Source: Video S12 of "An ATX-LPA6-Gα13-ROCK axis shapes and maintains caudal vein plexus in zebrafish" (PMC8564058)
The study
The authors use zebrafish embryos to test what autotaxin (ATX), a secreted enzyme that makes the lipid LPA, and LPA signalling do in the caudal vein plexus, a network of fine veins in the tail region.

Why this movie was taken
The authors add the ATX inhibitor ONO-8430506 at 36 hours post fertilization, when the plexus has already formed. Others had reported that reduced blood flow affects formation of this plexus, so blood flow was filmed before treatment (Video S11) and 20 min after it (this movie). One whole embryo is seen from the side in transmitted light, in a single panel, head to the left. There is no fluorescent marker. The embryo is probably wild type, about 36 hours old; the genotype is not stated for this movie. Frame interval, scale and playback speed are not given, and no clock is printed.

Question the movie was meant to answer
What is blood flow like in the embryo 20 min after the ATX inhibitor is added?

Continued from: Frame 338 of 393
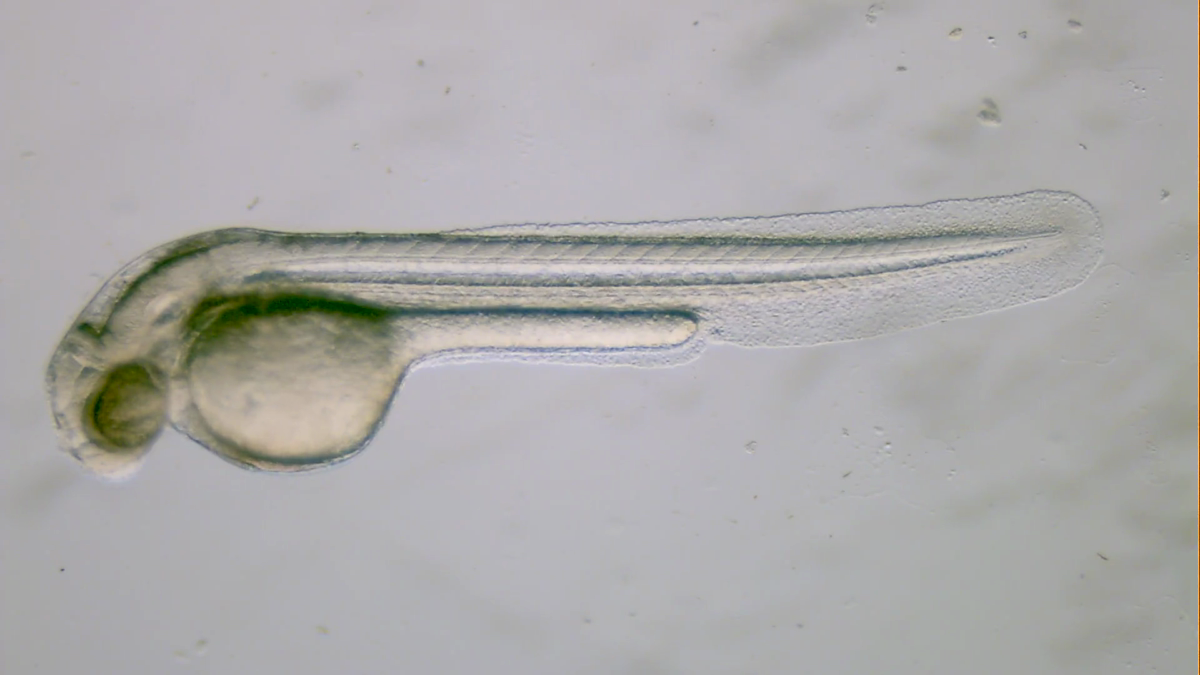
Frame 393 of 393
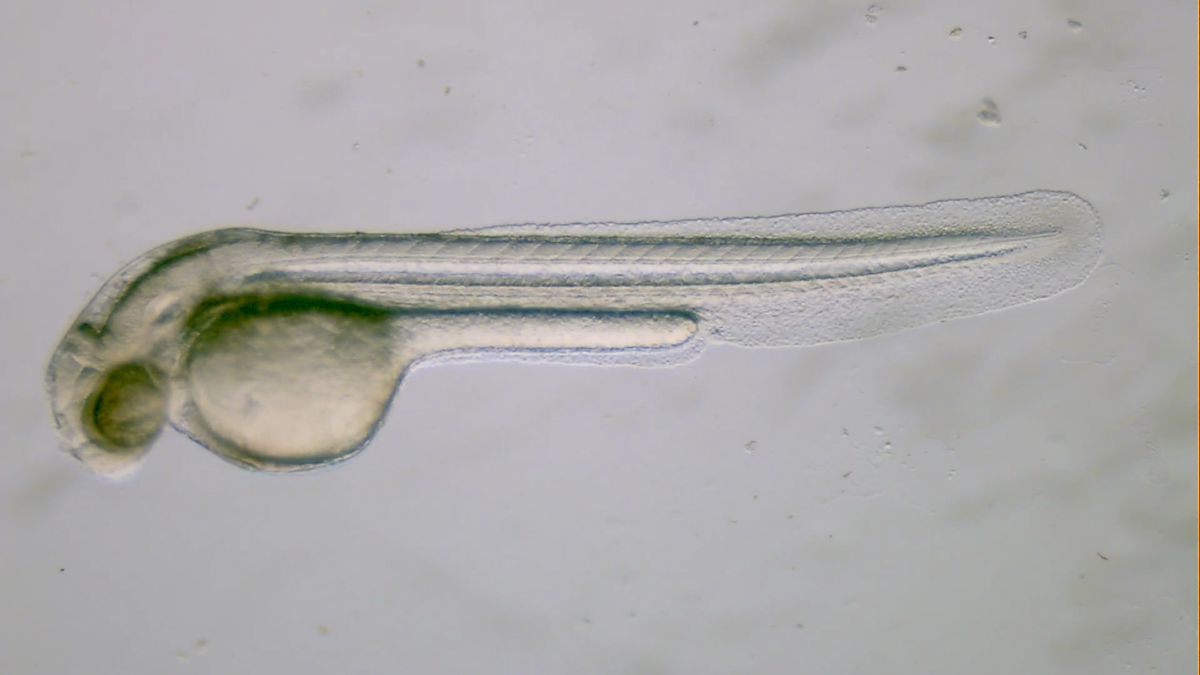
The embryo's circulation ends the movie as it began. The heart beats four to five more times at the same interval, blood runs tailward in the aorta and headward through the caudal vein plexus and cardinal vein, and the yolk-margin stream still moves toward the heart. The heart region has not swollen and the trunk stays still.

Blood flow therefore persists in the tail 20 minutes after autotaxin inhibition. A fast change in vessel tone through smooth muscle is unlikely at this age, because in zebrafish the aorta's mural cells first appear at about 36 hours and gain smooth-muscle markers only after three days (PMC8537713). Endothelial cells could still change vessel calibre themselves. The movie gives no sign of circulatory collapse and leaves room for the drug to act on plexus endothelium through lost LPA signalling. It cannot exclude a modest change in flow, which would need a vehicle control.

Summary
The embryo's heart beats and its blood circulates throughout the movie, 20 minutes after autotaxin inhibition. A chamber between eye and yolk fills and empties 31 times from frame 1 to 393, once every 12.5 frames, with beat-to-beat intervals of 12 or 13. At an assumed 25 to 30 frames per second, the rate is 2.0 to 2.4 beats per second, normal for this age.

Blood cells run tailward in the aorta, turn near the tail tip, return headward through several channels of the caudal vein plexus and the cardinal vein, and move along the lower yolk margin toward the heart. Each of these directions holds in every interval, while notochord and fin fold show none. Plexus cells advance by about 0.2% of body length per frame, roughly 0.15 mm per second if the embryo is 2.7 mm long and the movie runs at video rate. The trunk and fin fold keep their form, with no swelling or collapse.

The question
Blood flow continues 20 minutes after the inhibitor, including in the caudal vein plexus. A single cell moving headward through an upper plexus channel in frames 5 to 10 shows this directly, and the same flow is present at the end. In the film taken before treatment, which seems to show the same embryo, almost the same plexus channels carry blood, so no channel has visibly closed or fused. Its heart beats once every 11.5 frames, so the rate after treatment is about 8% lower if both films run at one frame rate. Cardiac arrest and loss of tail flow are excluded. A modest slowing is possible, but one embryo without a vehicle control cannot assign it to the drug.

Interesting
1. Flow in the trunk vessels may be slower than before treatment, while the plexus changes little. The apparent speed of traceable cells falls by about a third in the aorta and a quarter or more in the trunk cardinal vein. In the plexus it falls slightly in the lower channel and does not fall in the upper one. I am sure of the directions, unsure of the speeds, because the fastest cells blur. Drug, handling, cooling or anaesthesia could explain it. High-speed imaging of labelled red cells, with vehicle-treated siblings, would test it.

2. The heart chamber draws back toward the yolk over about half a beat and refills in about a quarter. Aortic cells drift slowly during refilling and become hard to trace after emptying begins, so the chamber is probably the ventricle, filled quickly by the atrium. The pulse is clear in the tail aorta and weak in the plexus. I am fairly sure of the timing, unsure of the chamber. Labelled heart muscle would settle it.

3. The trunk muscles never twitch. Anaesthesia, a quiet interval or a drug effect could explain this; anaesthesia seems likeliest, and it can itself slow the blood: low-dose tricaine reduced red-cell speed in other embryos (PMC8318303). The stillness is certain, its cause is not. Longer movies with and without anaesthetic, and a touch test, would separate these.

